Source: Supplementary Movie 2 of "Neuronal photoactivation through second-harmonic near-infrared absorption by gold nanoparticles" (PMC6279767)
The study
The authors test whether gold nanoparticles, excited with low-power femtosecond-pulsed near-infrared light (1040 nm), can be used to stimulate cells, in mouse cortical neurons and in the epitheliomuscular cells of living Hydra vulgaris.

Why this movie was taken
It tests targeting of individual cells. The transgenic Hydra expresses the calcium indicator GCaMP6s (green, brighter when calcium rises) in epitheliomuscular cells and was incubated with 30 nm gold nanoparticles carrying a green tag (DY488), so both signals share one colour. Cells can be distinguished as dark shadows haloed by green. The animal was sedated and held in 1% agarose. Single cells, with or without nanoparticles seen on their membrane, were targeted with spiral laser scans (about 25 µm across, about 1.2-1.5 s, 20 mW), four stimulations in all; the sites are not marked in the frames. Imaging was at 1.54 frames per second; no clock or scale bar is shown.

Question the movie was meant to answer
Does green fluorescence change in any cells during the recording, and if so where, when and for how long?

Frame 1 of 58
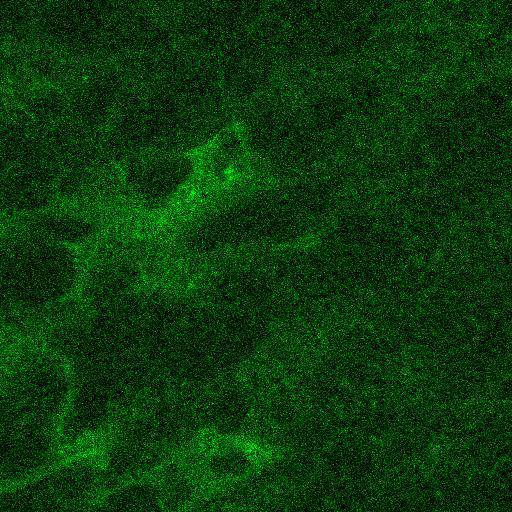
Hydra's body wall is built from epitheliomuscular cells, which serve as both skin and muscle: each epithelial body carries contractile processes at its base. Other work shows that these cells are electrically excitable and coupled by gap junctions, so a calcium rise can trigger contraction and may spread to neighbours. Here GCaMP6s reports calcium in their cytoplasm, while tagged gold nanoparticles on some membranes share the same signal. The experiment asks whether a spiral scan can make one chosen cell raise its calcium. Gold probably concentrates the pulsed light into local heating or an intense field at the membrane, which could depolarise it or make it leaky. Calcium would then enter through channels or the disturbed membrane, or come from stores.

The tissue appears to be at a low baseline, with no cell glowing throughout its body. Fluorescence forms a meshwork of strands around several dark cell shadows, including a long one beside the brightest strand and a small one enclosed by a ring. Much of the remaining sheet is dim. The few bright specks in the strands could be nanoparticle clusters or GCaMP-rich cytoplasm. Brightness alone therefore cannot be read as activity; only a change over time, within a cell's outline, would indicate a calcium response.

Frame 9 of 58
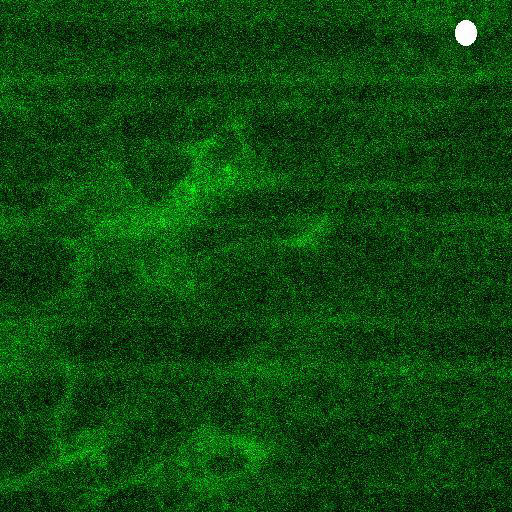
One small part of the sheet, probably the edge of a single epitheliomuscular cell, has brightened, but the first scan cannot have started it. For about the first 4 s the cells hold their baseline. Then the tip of the thin strand beside the long dark cell shadow brightens by roughly 40% and widens into a wedge, which is still there in this frame. The marker dot probably signals the first laser scan, though it does not show the target. The wedge is already near its full strength before the first straight bands appear, so it precedes the scan light. Other strands begin to creep slightly at about this time, so a cell edge moving into focus is the simplest reading, although a spontaneous local calcium rise remains possible.

The bands cross cell borders in straight rows and are probably stray stimulation light, not calcium. The other haloed cells show no convincing rise, so there is no sign yet of a response to the scan.

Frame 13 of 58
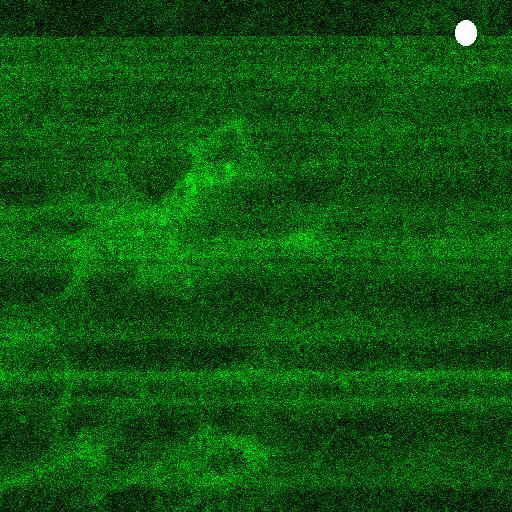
The epitheliomuscular cells show no clear calcium response to the first stimulation, and a second one is now starting. The stray-light bands and the marker dot are absent for two frames, then return together, the bands beginning near the top of this frame, which strengthens the link between both and the laser scan. The gap gives the cleanest view so far: the haloed cells look as they did before, and no dark cell shadow has filled with signal. GCaMP6s usually takes seconds to decay, so a strong rise should still have been visible, though a weak one could be lost in the noise.

The wedge at the strand tip persists through the gap without clearly growing or spreading. This steadiness, and its start before the scan, fit best with a cell edge that has shifted into focus, although a slow spontaneous calcium rise cannot be excluded. The overall brightening now crosses every cell alike and is probably stray light, not calcium.

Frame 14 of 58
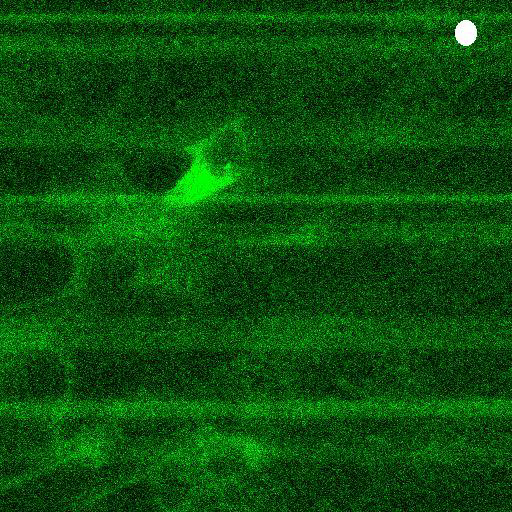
One epitheliomuscular cell, or a compact part of it, now raises its calcium sharply during the second stimulation. The cytoplasm between the long dark shadow and the small ringed one jumps from a dim strand to a near-saturated, sharp-edged patch within one frame, about 0.65 s. GCaMP6s brightens within this outline, while stray light would form bands across the sheet. The timing strongly suggests that the scan triggered the rise, although the unmarked target leaves a coincidental spontaneous rise possible.

Calcium probably floods in through voltage-gated channels or a membrane made leaky around heated gold, perhaps with release from stores; the frames cannot separate these. The ring's strands brighten slightly beside the patch, but the strand beyond it and the more distant cells do not, so gap junctions have not visibly spread the signal. The patch does not clearly shorten, and the dark shadows stay dark, so my earlier expectation that a shadow would fill was wrong.

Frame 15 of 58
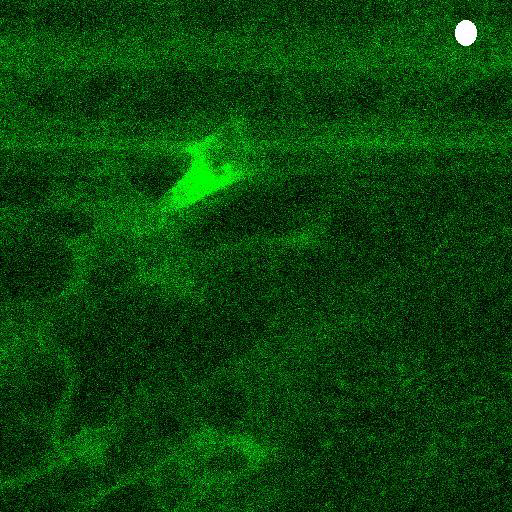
The epitheliomuscular cell's calcium rise is still growing and now fills more of the cell. In about 0.65 s the near-saturated signal pushes into the strand bordering the small dark shadow on the long shadow's side, which was only dim before, and toward the pointed tips at the base of the patch. Calcium is probably diffusing or being regenerated from channels or stores within one continuous cytoplasm, since no border interrupts the signal, though an adjoining cell that has joined in cannot be excluded.

The stray-light bands stop partway down this frame, yet the cell's lower part, scanned after that, stays bright. This supports a real calcium rise that outlasts the scan, at least briefly. The far side of the ring stays dim and the other haloed cells keep their baseline, so gap-junction spread is still not visible. The cell's larger bright area reflects filling; it does not clearly contract.

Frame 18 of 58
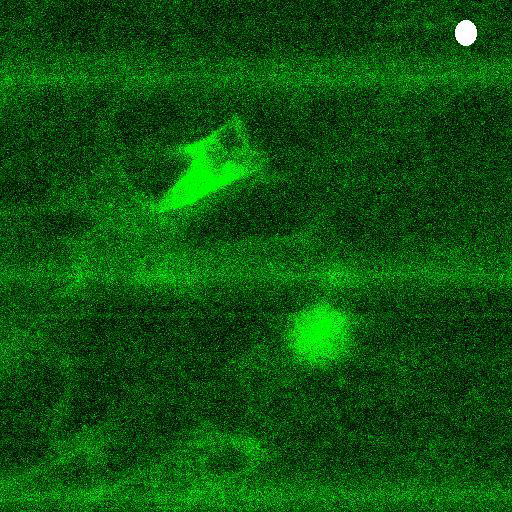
A second site, probably another epitheliomuscular cell, is now raising its calcium as a third stimulation begins. A small spot appears in a dim part of the sheet when the marker returns, and within about 0.65 s it expands around the same centre into a near-saturated, soft-edged disc. Stray light would make bands, so this is a local signal, probably calcium spreading outward from a site of entry or store release. Its roundness and lack of a cell outline also allow a deeper, blurred cell, or local heating or damage around gold.

The first cell stays bright through a frame without the marker or bands, so its calcium outlasts the scan by at least 2 s. The signal now also brightens the far side of the ring, which suggests that this is one cell's cytoplasm around an unlabelled interior, although a neighbour's border remains possible. The haloed cells between the two sites show no clear rise, so gap-junction spread is not visible.

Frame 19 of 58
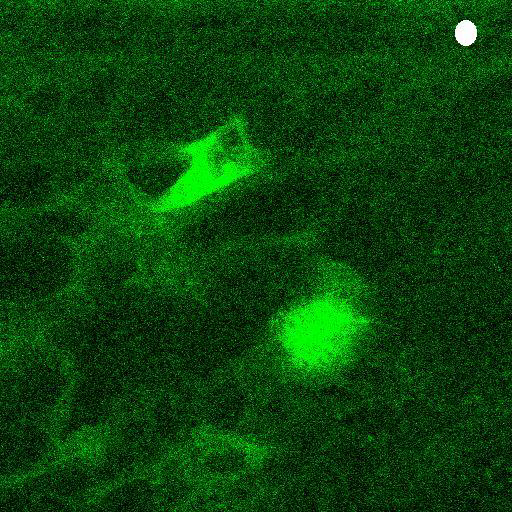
The second responding site is still raising its calcium, and the signal is now taking on a cell-like shape. In about 0.65 s the near-saturated disc grows all round into an uneven patch with a small point on one side, and a dimmer lobe with a curved outer edge, only hinted at before, stands out on the side toward the first cell. Calcium is probably spreading from the stimulated spot into the rest of one epitheliomuscular cell, by diffusion or by further release. The lobe could instead be a coupled neighbour beginning to respond through gap junctions; no clear border decides between them.

The stray-light bands stop about a third of the way through this frame, yet this site, scanned later in it, keeps growing. Lingering scan light therefore cannot explain it, and the emerging outline makes simple heating or blur less likely than I suggested, though membrane damage remains possible. The first cell stays bright without clear decay or contraction, and the other haloed cells remain near baseline.

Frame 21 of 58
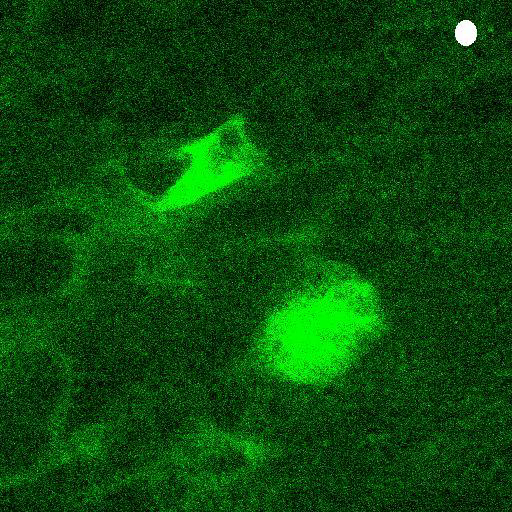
The second site's calcium rise is still spreading although its scan has ended, so the cell is probably sustaining the rise through continued entry or store release, with diffusion carrying it outward. Over about 1.3 s, including a frame with neither marker nor bands, the near-saturated core grows around its rim, most at its two ends, while the dim lobe on the near side brightens into a rim around a dimmer pocket. The signal advances from the core and no clear border separates the lobe, which favours one cytoplasm filling around an unlabelled space, though a coupled neighbour remains possible.

The marker and stray-light bands return, probably for the fourth stimulation, but no new site has responded yet. The first cell shows no extra step: signal keeps creeping into its ring at about the pace it had before the marker came back, so slow filling of the same cytoplasm explains it better than a renewed stimulus. The tissue between the second site and the wedge-shaped strand begins to lift above baseline, while cells nearer the first site do not.

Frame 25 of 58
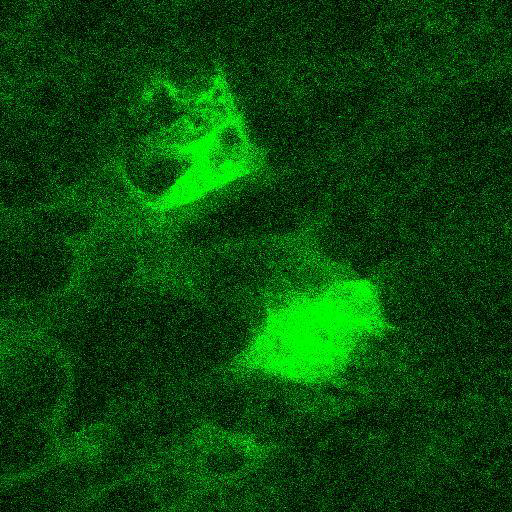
A third site, probably a neighbouring epitheliomuscular cell, has now raised its calcium right beside the first cell. The signal starts as a small patch about 1.3 s into the fourth scan, while the marker is on, separated from the first cell by a dark gap. Within about 0.65 s, as the marker goes off, a meshwork of strands lights up across that gap, and over the next 0.65 s it strengthens. This separate start argues against a wave from the first cell and suggests that the fourth scan targeted this site, though gap-junction coupling could have helped. The dark holes are probably vacuoles, common in Hydra epithelium, with calcium spreading through the thin cytoplasm between them.

The second site fills its dimmer pocket and gains pointed corners, which supports one cell filling with calcium. A dim, haloed area between this cell and the wedge-shaped strand has also nearly doubled its signal since the second site lit up. It may be thinner cytoplasm of the same cell, out-of-focus light, or a neighbour receiving a weak signal through gap junctions. Contraction is not clear. Both earlier responses persist, and the more distant haloed cells stay near baseline.

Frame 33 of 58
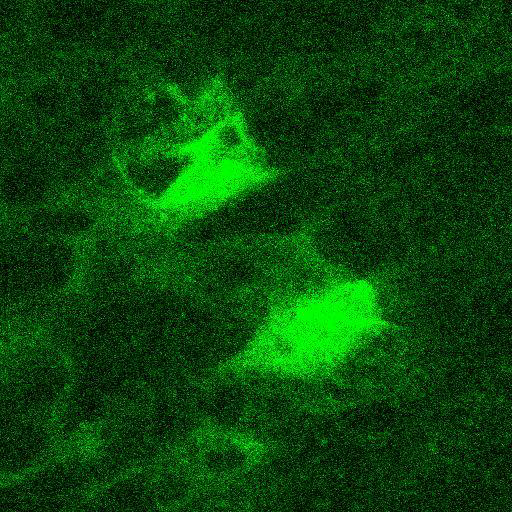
The first cell's neighbourhood produces a second, abrupt calcium rise with no scan to cause it. About 3.5 s after the last scan ended, a narrow strip along its base, beside the long dark shadow, lights up within one frame, and in the next the signal reaches both ends of the strip and makes a pointed tip. The middle of the strip is already fading here while the tip stays bright. This brief, spreading course fits calcium release or entry igniting in more of the cell, or in an adjoining process or neighbour joining late through coupling. A focus shift is unlikely, because other strands do not change in that frame.

The stimulated cells otherwise keep calcium high for about 5 s, so continued entry or slow clearance probably sustains it; a leaky membrane could explain this. The third site's meshwork dims and loses crispness, perhaps as calcium clears. The second cell fades along its lower, tapering side while its core stays near saturation, hinting at early, uneven recovery.

The dim area beside the second cell holds its raised level, while cells nearer the first site stay near baseline, so any gap-junction spread is limited to close neighbours. Contraction remains unproven.

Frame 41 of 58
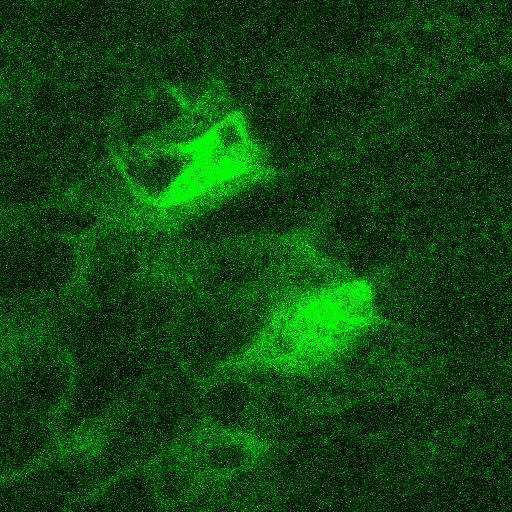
The second and third responding sites are now recovering slowly, probably because calcium pumps and exchangers are removing calcium faster than it enters. Over about 5 s without a visible scan, the second cell's near-saturated core shrinks toward its blunt upper end, while its tapering lower side turns grainy and dim. The third site's meshwork also fades to a few thin strands. The baseline cells nearby do not dim in step, which argues against bleaching or a general loss of focus. GCaMP6s unbinds calcium slowly, so the true calcium fall may be faster than it looks. Recovery suggests the membrane is not badly torn, though leakage of the sensor could also dim a cell.

The first cell's core lags: most of it stays near saturation, which could hide a decline. The strip at its base that lit up late has by contrast lost most of its rise within about 7 s, and the tip nearly half, so some cytoplasm here can clear calcium fast.

The dim area between the second cell and the wedge-shaped strand does not fade with that cell. Light spilling from the bright core should have dimmed too, so this is more likely a separate, weakly raised neighbour or a slower-clearing part of the cell. The second cell keeps its outline as it fades, so contraction is still not evident.

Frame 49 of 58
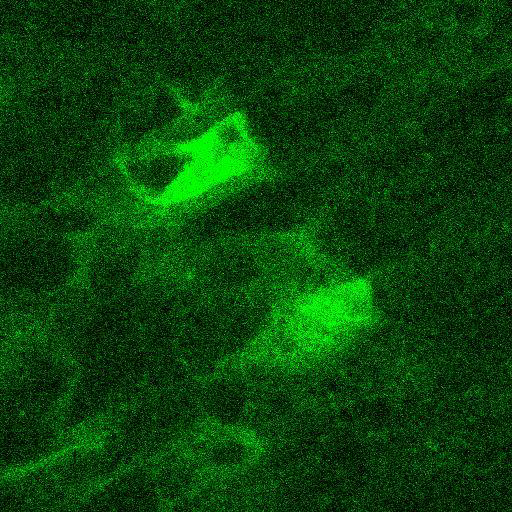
The second cell keeps lowering its calcium, probably by pumping and exchange, but slowly. Over about 5 s its near-saturated core breaks up into grainier, dimmer signal, strongest near the blunt upper end, while the tapering side fades further into the surrounding sheet. The decline is gradual, with no new rise. About 20 s after its response began, the cell is still well above its neighbours. Continued entry or impaired clearance could explain this, but in the study's companion recording unscanned tissue also takes tens of frames to dim after a body-wide rise, so slow recovery alone need not mean damage.

The first cell still lags. Its core remains near saturation, so a fall there could be hidden. Signal around its small dark interior holds and the dark space narrows slightly, consistent with slow filling, while only the tip beside the long shadow keeps fading. The third site has little left to lose, with only thin strands remaining, and the dim area beside the second cell stays raised.

A distant strand near the edge of the sheet brightens abruptly, then dims slowly, as the tissue there slides toward the responding cells, more like movement through focus than spreading calcium. Neither bright cell clearly shortens.

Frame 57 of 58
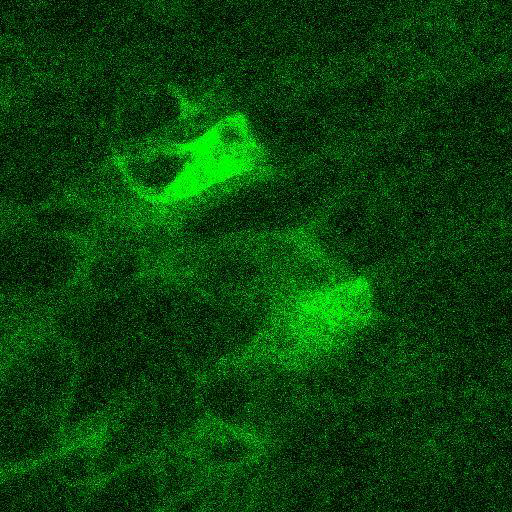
The stimulated cells are still clearing calcium, only slowly, and neither bright cell is back at baseline as the recording nears its end. The second cell loses a little more signal over about 5 s: its core turns grainier, with the strongest signal still at the blunt upper end. About 26 s after its response began it is still well above its neighbours, perhaps because continuing entry through a disturbed membrane nearly balances pumping.

The first cell's core dims by only a few percent, with no sudden change. Part of it still saturates at about 28 s, so its true rate of fall is hidden. The third site's few strands barely change. The dim area beside the second cell stays level while that cell falls, which favours a weakly raised neighbour or separate process over spilled light.

Three of the four scans were therefore followed by lasting, local rises; any spread through gap junctions stayed with close neighbours. Unstimulated strands below the responding cells keep sliding toward them while the far side of the sheet hardly moves. This slow deformation began before the first response, so it cannot be read as contraction triggered by the scans. These frames cannot show which cells carried gold, or whether the slow recovery reflects injury.

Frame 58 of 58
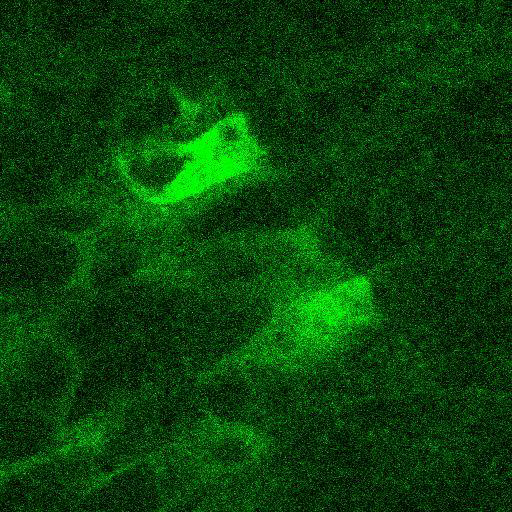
The stimulated cells end the recording with calcium still raised, and this last 0.65 s shows no new response, step in recovery or contraction. The small differences in texture within both bright cells and in the distant strands are no larger than those between earlier neighbouring frames, so they are noise, not biology.

Much of the first cell's core remains near saturation, and the second cell is still clearly above the surrounding sheet, with the dim area beside it also raised. Continued entry or slow clearance probably still holds calcium up in both cells. Because the movie stops before either returns to baseline, it cannot show whether they fully recover or were injured. There is no late wave into the wider sheet.

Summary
Epitheliomuscular cells form Hydra's body wall, serving as both skin and muscle. Other work shows they fire action potentials that likely pass through gap junctions [PMC7452734]. For about 8 s they stay near baseline, with no clear response to the first scan (about 5 s); one strand tip brightens just before that scan, so not because of it. During the second, at about 8.4 s, GCaMP6s reports a steep calcium rise in one cell, which then fills around a small unlabelled interior. A second cell rises at about 10.4–11 s and keeps filling after its scan ends. A third site, beside the first cell, rises at about 14.3–15.6 s as a fine meshwork. At about 18 s, with no scan, a strip along the first cell's base lights up and largely fades within about 8 s. Gold-concentrated light probably disturbs or depolarises the membrane and lets calcium in, perhaps aided by stores; the movie cannot separate these. From about 20 s the second and third sites fade slowly, probably as pumps outpace entry, while the first cell stays near saturation. At about 37 s both large responses remain above baseline. Contraction and wide spread are not evident.

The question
Yes: fluorescence rises at three main places. The first cell, beside the long dark shadow, rises at frame 14 and is still bright, part of it saturated, at frame 58 (about 28 s); a strip at its base adds a brief rise at frames 29–31. The second cell appears as a spot at frame 17, fills by frames 21–25, fades from about frame 33, and is still raised at the end (about 26 s). A dim area beside it also rises over frames 19–25 and stays raised. The third site appears at frame 23 and is reduced to thin strands by frame 41. Where, when and the minimum durations are clear. The movie answers only partly overall: full duration is cut off, saturation hides the first cell's decay, and neither the scan targets nor the cells carrying gold are identified.

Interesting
1. Calcium stays raised for over 25 s after scans of about 1.5 s. Continued leak, impaired pumping or injury could explain this. However, in the companion recording unscanned tissue also dims over tens of frames, so part of the slowness may be normal for this sensor and tissue. The persistence is clear, its cause uncertain. A cell-impermeant dye, calcium-free medium and longer recording at lower gain could distinguish them.

2. The signal stays largely local despite known coupling. In the companion recording, the whole visible body column brightens as a scan begins, so this tissue can show widespread activity. Here, high calcium may close gap junctions, or the signal may be too weak to excite neighbours. Two places hint at limited spread: the dim area beside the second cell, which does not fade when that cell does, and the rim of the rounder dark shadow beside the first cell, which brightens between about frames 19 and 30 and then holds. I am fairly sure wide spread is absent, but unsure whether these are neighbours or processes of the responding cells. Membrane labelling, dye coupling and gap-junction blockers would test this.

3. The second cell loses signal from its tapering side before its blunt end. Thin cytoplasm may clear faster, or entry may persist at the blunt end; a slow sliding of the sheet and focus could contribute. I am moderately sure of the pattern. Volumetric imaging with a reference dye, with gold positions mapped, would test it.

